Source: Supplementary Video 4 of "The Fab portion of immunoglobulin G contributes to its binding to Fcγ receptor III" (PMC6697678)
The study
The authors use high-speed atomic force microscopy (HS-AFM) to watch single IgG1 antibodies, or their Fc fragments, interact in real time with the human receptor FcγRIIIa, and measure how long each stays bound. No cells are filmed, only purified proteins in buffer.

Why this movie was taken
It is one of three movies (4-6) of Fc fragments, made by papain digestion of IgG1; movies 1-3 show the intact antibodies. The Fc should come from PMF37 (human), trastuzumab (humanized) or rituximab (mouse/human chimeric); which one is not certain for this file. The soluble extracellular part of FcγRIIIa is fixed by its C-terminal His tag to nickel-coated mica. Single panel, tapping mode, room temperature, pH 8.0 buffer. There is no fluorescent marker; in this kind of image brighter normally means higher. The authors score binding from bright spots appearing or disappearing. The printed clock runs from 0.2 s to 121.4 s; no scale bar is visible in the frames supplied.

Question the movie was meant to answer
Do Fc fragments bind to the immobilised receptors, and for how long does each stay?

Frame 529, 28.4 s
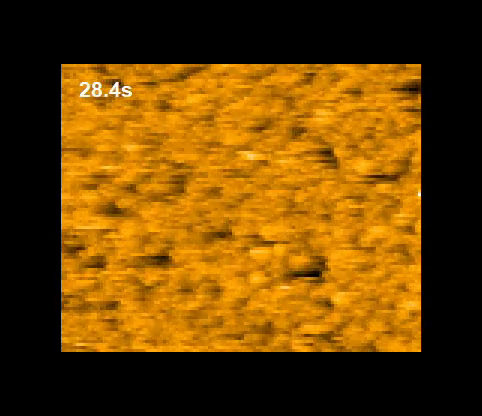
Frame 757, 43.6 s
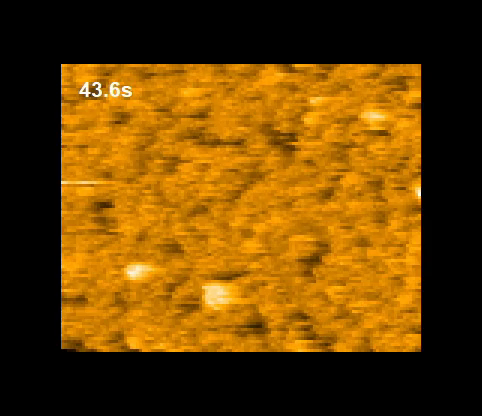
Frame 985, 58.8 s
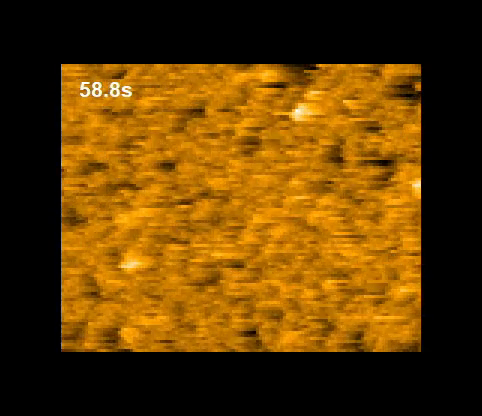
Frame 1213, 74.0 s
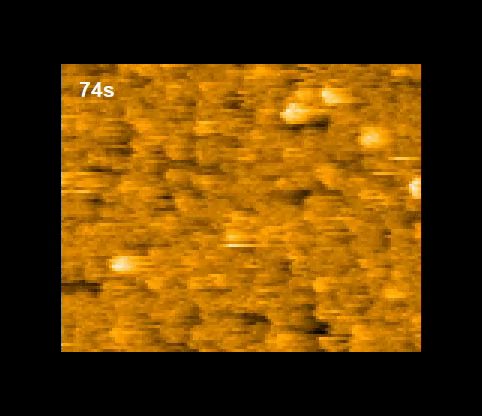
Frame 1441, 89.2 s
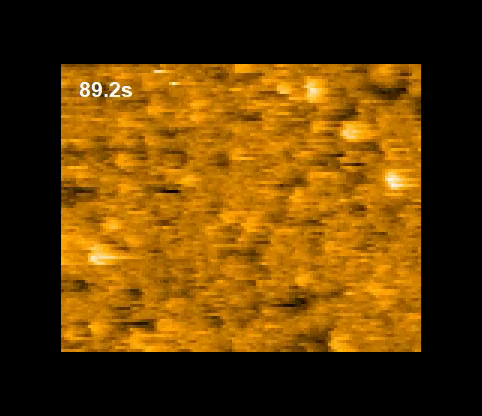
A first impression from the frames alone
Fc stays seem too spread out for one release rate: about a second versus 26-75 s. Seen: many spots last a scan to about 3 s, others about 6 and 9 s, while individual sites stay occupied for about 26, 28 and 75 s, plus one of at least 62 s still present at the end. Known: Fc glycans, especially core fucose, tune this interaction, and one Fc is expected per receptor. Inference: there may be at least two bound states, such as a glancing contact and a fully seated interface, or mixed glycoforms or receptor orientations. A single exponential is also broad and the event count is small, so this is a hypothesis. Nonspecific sticking and unseen exchange are real alternatives.

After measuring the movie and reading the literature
A few antibody fragments overstay on the receptor layer
In one movie most rituximab Fc fragments leave the receptor-coated surface within a second or two, but 5 of 80 tracked spots stay 27 seconds or more, which one release rate cannot explain; without a blocked-receptor movie, nobody can tell whether those five are held by receptors or merely stuck.

What is missing comes first. No movie has blocked receptors or nickel mica without receptor, so the cause of the long stays cannot be tested. What can be tested is whether they exist and whether one release rate covers them.

Rituximab Fc fragments (title card) land on a packed layer of FcγRIIIa. After drift correction, 5 of 80 tracked spots stay 27 s or longer, and the five remain at looser and stricter thresholds, although the longest tracks fragment at the strictest. Two stays of about 27 s have a seen start and end; one lasts about 75 s with an ambiguous end; two, of at least 62 and 68 s, are still present when the movie stops. Against them, 56 of 80 last under 1.5 s.

With unfinished stays censored, two exponentials beat one by 57 log-likelihood units even after edge starts and fragments are removed (N=61), against a maximum of 5.7 in 200 single-rate simulations. Spots injected into a quieter movie were all found, with 95-98% of durations correct. The first reader's observation stands, with the caution that the slow component rests on five events.

The reader's explanation, two bound states, is neither shown nor excluded. Stays over 25 s also occur with PMF37 Fc (2 of 52) and trastuzumab IgG (5 of 125), but not with trastuzumab Fc (0 of 40), rituximab IgG (0 of 61) or PMF37 IgG (0 of 47). This follows neither Fragment versus whole antibody nor antibody identity, so I lean to a sticky minority (50%, inferred). Several measurements go against me: in this movie long spots are no brighter than brief ones (p=0.35), their sites show no consistent pit, the Fc runs as one clean band, and one stay ends in a single step. A strong-binding glycoform remains possible (30%). That all five begin after 30 s is unremarkable (P=0.30).

The paper gives rituximab Fc as 0.31 s from one fitted curve, with bars visible to about 4 s on a 30 s axis. The passages read mention neither these stays nor any exclusion. A handful of events could be invisible on that scale, and because I dropped single-scan visits I do not claim that the published value is wrong.

Streptavidin work shows that the HS-AFM tip itself shortens residence. I found no two-component single-molecule dwell analysis of this pair in open papers. Outliers of this kind are common in surface assays (established knowledge), so this is a new case of a known kind. Repeating the movie on anti-CD16-blocked receptors and bare nickel mica would decide it.

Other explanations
1. Real molecular heterogeneity of receptor binding: afucosylated Fc, receptor glycoform or orientation (~30%). For: normal spot height, clean gel, clean release; glycoforms not defined in Methods; core-fucose loss strengthens binding. Against: 0 of 40 tracks in trastuzumab-Fc and 0 of 61 in rituximab IgG, which carries the same Fc source. Not testable in these files.
2. Two conformational states of one ordinary complex (~10%). For: two time scales. Against: the same 0-count movies; no change of height during the stays, a weak test because AFM may not resolve it.
3. Unseen exchange of Fc at one site (~5%). Against: no dark gap beyond ~1 s, while 4 of 5 sites were near layer level beforehand. The fifth (edge) site was already bright and was tracked at 43-50 s, so repeated occupancy is possible there. Exchange faster than one scan cannot be excluded.
4. Fixed bumps, drift or tracking artefact (~5%). Against: scans differ, 4 of 5 appear from layer level, injected spots recovered. It may explain part of movie 2, where three of seven stays over 20 s were on sites above the 94th percentile beforehand.
5. Single exponential with luck (<1%): gain 57 against a simulated maximum of 5.7.
Modifier: the scanning tip can dislodge weak binders (PMC7496922), so neither constant need be a solution rate.
Note: small two-exponential gains (about 2-10) also occur in movies 1, 3 and 5, so a mild gain alone is not evidence of a long class.

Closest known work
Nearest: PMC6697678 (source, opened): same movies, single short dwell time per protein. New here: the count and censored two-component description of the long class (5 of 80 tracks), without a cause.
PMC7496922 (opened, passages): HS-AFM residence of streptavidin on mono- and bidentate biotin sites; residence depends on valency and on the tip. Same method and issue; different proteins.
PMC4596520 (opened, passages): fucosylation and FcγRIIIa affinity of rituximab variants by steady-state SPR; no single-molecule dwell times.
PMC9524020 (opened, passages): glycan heterogeneity of IgG1 and FcγRIIIa; no single-molecule dwell distribution in the passages read.
PMC13261076 (opened, passages): glycoengineered FcγRIIIa makes bonds more force-resistant; no two-component lifetime in the passages read.
PMC5719016 (abstract only): hexameric Fc shows complex, density-dependent FcγR binding.
Six searches found no two-component single-molecule dwell analysis of this pair; subscription papers were not searched.

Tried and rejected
- Late onset as a sign of accumulating stickers: dropped, P=0.30.
- Brightness: long versus brief p=0.35 in this movie; p=0.095 in movie 6 (2 versus 21, long ones brighter). In movie 2 long spots are clearly brighter (7 versus 48), so equal height holds for movie 4 only.
- Pits under long spots: no consistent pattern, though the 76 s site and movie 6's 49 s site were low (12th and 8th percentile), which would fit a gap in the layer.
- 'Trastuzumab IgG has the most long stays': withdrawn; 8 versus 5 at z>4 but 5 versus 5 at z>5.
- Inverted-polarity control: not usable, shadows and pits are real and numerous.
- Track fragments: 4 of 80 beside long sites; removing them and edge starts keeps the result.
- An effect on the paper's mean dwell time: not estimated, because single-scan visits were dropped.
- Nickel-histidine binding of Fc: no direct test found.

